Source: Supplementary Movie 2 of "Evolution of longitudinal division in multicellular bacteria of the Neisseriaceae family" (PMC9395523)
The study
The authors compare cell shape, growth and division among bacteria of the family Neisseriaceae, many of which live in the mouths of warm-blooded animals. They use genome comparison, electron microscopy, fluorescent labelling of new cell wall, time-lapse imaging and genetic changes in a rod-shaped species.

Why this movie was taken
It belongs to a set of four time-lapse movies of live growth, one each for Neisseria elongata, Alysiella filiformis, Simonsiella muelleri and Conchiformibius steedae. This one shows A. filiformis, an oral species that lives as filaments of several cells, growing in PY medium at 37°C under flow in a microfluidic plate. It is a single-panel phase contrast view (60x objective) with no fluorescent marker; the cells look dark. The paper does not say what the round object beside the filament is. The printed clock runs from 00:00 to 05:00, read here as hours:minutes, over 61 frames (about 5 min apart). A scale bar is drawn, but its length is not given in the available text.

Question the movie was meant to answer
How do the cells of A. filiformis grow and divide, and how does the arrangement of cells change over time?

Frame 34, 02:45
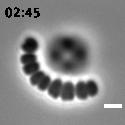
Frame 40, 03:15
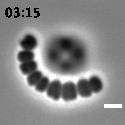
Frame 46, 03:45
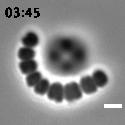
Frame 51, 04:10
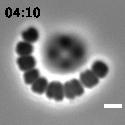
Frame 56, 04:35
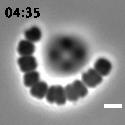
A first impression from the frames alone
Sisters of cell five diverge: the new end daughter turns dense and stays uncleft while its inner sister stays pale and starts dividing. Seen: while cell five's halves are still joined (about 02:15-02:30), the half at the free end looks darker than its sister, and the contrast grows. By 05:00 the end daughter is dark, squarish and without a clear cleft. Its inner sister is pale and notched at both ends. Both ends of the filament then carry a dense cell that is not visibly dividing. The end daughter did widen, so it is not arrested like the original terminal cell. Inference: sisters in this row may get different fates or cycle lengths by position, with end cells becoming denser and slower. Alternatives: the end may tilt up, so phase contrast looks through more cell, or having no neighbour on one side may change the halo.

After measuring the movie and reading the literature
End cell looks darker but grows normally
In one growing chain of mouth bacteria the end cell turns darker than its sister, but it grows as fast as most of its neighbours, and the darkness is more likely an effect of which way that end points under the microscope than a special cell fate.

Two tests that would settle this could not be run: tilt (no z data) and dry mass. One test went against my first reading: a cell's change in darkness does not follow its change in image height (r 0.00 over 9 cells). All A. filiformis statements rest on 1 filament and 1 end sister pair.

The first reader saw the end daughter of cell five turn dark and stay uncleft while its inner sister stayed pale and began to divide. That is in the pixels. The grey gap between them grows from 10.7 to 22.5 units (frames 31-61), more than in any of the other three sister pairs. After background subtraction most of the change is in the end daughter (-8.9), though one inner cell darkens as much (-9.6).

A different fate or slower cycle is not supported. The end daughter's area doubles in 2.9 h, third fastest of eight growing cells, while its pale sister is slowest at 4.5 h. At the last frame four inner cells lack a clear notch too, one of them larger than the end daughter. The end daughter looks smaller when first separable and catches up (ratio 1.33 to 1.10). Its mother, also an end cell, was no darker than its neighbours and divided in the same round.

Why is it dark? The chain's tip stays at constant darkness while it points below horizontal, then darkens as it swings upward, to 52 degrees above. Both are smooth trends, so the match (r -0.99) shows timing, not cause. All nine cells are darker on their upper side, and so is the inert pillar. In S. muelleri, two of two newly broken upper ends darken and neither matching lower end does, which a general "end cells become dense" rule would not predict. I infer direction-dependent phase-contrast shading, possibly with tilt. Against this, the end daughter is already 13 units darker than its height predicts at frame 31, and an old upper S. muelleri tip became slightly paler. A plain end halo, or a small real density rise, remains possible.

The paper shows this movie as Supplementary Fig. 2c to 200 min without remark on the end cell, and other A. filiformis filaments in Supplementary Fig. 4. It says terminal cells may differ in two related species and asks for more study, and tells a reviewer there is no evidence of differentiation. My searches found no report on end-cell density in A. filiformis, but cover only open papers. Verdict: a real image difference, probably optical or geometric, with ordinary asynchrony of division. Low interest.

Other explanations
(a) Chain-end halo, no neighbour on one side, regardless of direction: about 15% as main cause. For: C5b was already 13 units darker than its height predicts at f31; halo and shade-off are known phase artefacts (PMC6988830). Against: C5 was an end cell without darkening for the first 80 min; 0 of 2 new lower ends in S. muelleri darkened.
(b) Real density increase or positional fate: about 10%; denser and slower together, under 5%. For: steady gap; both ends dark at f61; the height model leaves an end residual. Against: third fastest growth of 8; 4 inner cells equally uncleft; the previous end cell divided with the rest; an inner cell (C3a) darkened equally.
(c) Unequal daughters plus ordinary asynchrony, for the cleft delay only: about 65%. For: C5b smaller at f31; the 3 notched cells are 232-287 px at f61 vs 212. Against: C2b at 253 px is unnotched; a tilted cell would also look smaller.
(d) Drift of focus or display: under 5%. Against: near-constant background; cells change by different amounts in the same frames.

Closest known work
PMC9395523 (source, opened in passages) is nearest: it relays that terminal cells may differ in two related species, with no density or growth data for A. filiformis ends. New here are only single-filament measurements, which do not support a fate difference. PMC6988830 (opened in passages): halo and shade-off artefacts in phase contrast, in amoebae. PMC10102025 (opened in passages): dolphin-mouth structures that divide longitudinally; nothing on end cells in the passages found. PMC5952006 (opened in passages): review of longitudinal division; nothing on terminal cells found. PMC5364506 (search result only): halo-free phase contrast. Hedlund 2015, cited in the rebuttal on terminal cells, was not reachable.

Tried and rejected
Image height as the sole cause: rejected, since changes in grey and height are uncorrelated (r 0.00). Slower growth of the end cell: not found, while the same measure picks out non-growing C1. End-specific lack of cleft: notch depth at three thresholds detects the visible notches in C4a, C4b and C5a but does not single out C5b. Drift and repeated frames excluded. My first notch script failed and was rerun. S. muelleri masks merged late, so hand-placed 7x7 boxes were used. My earlier draft said about half the gap came from the sister paling; after background subtraction most comes from the end cell.

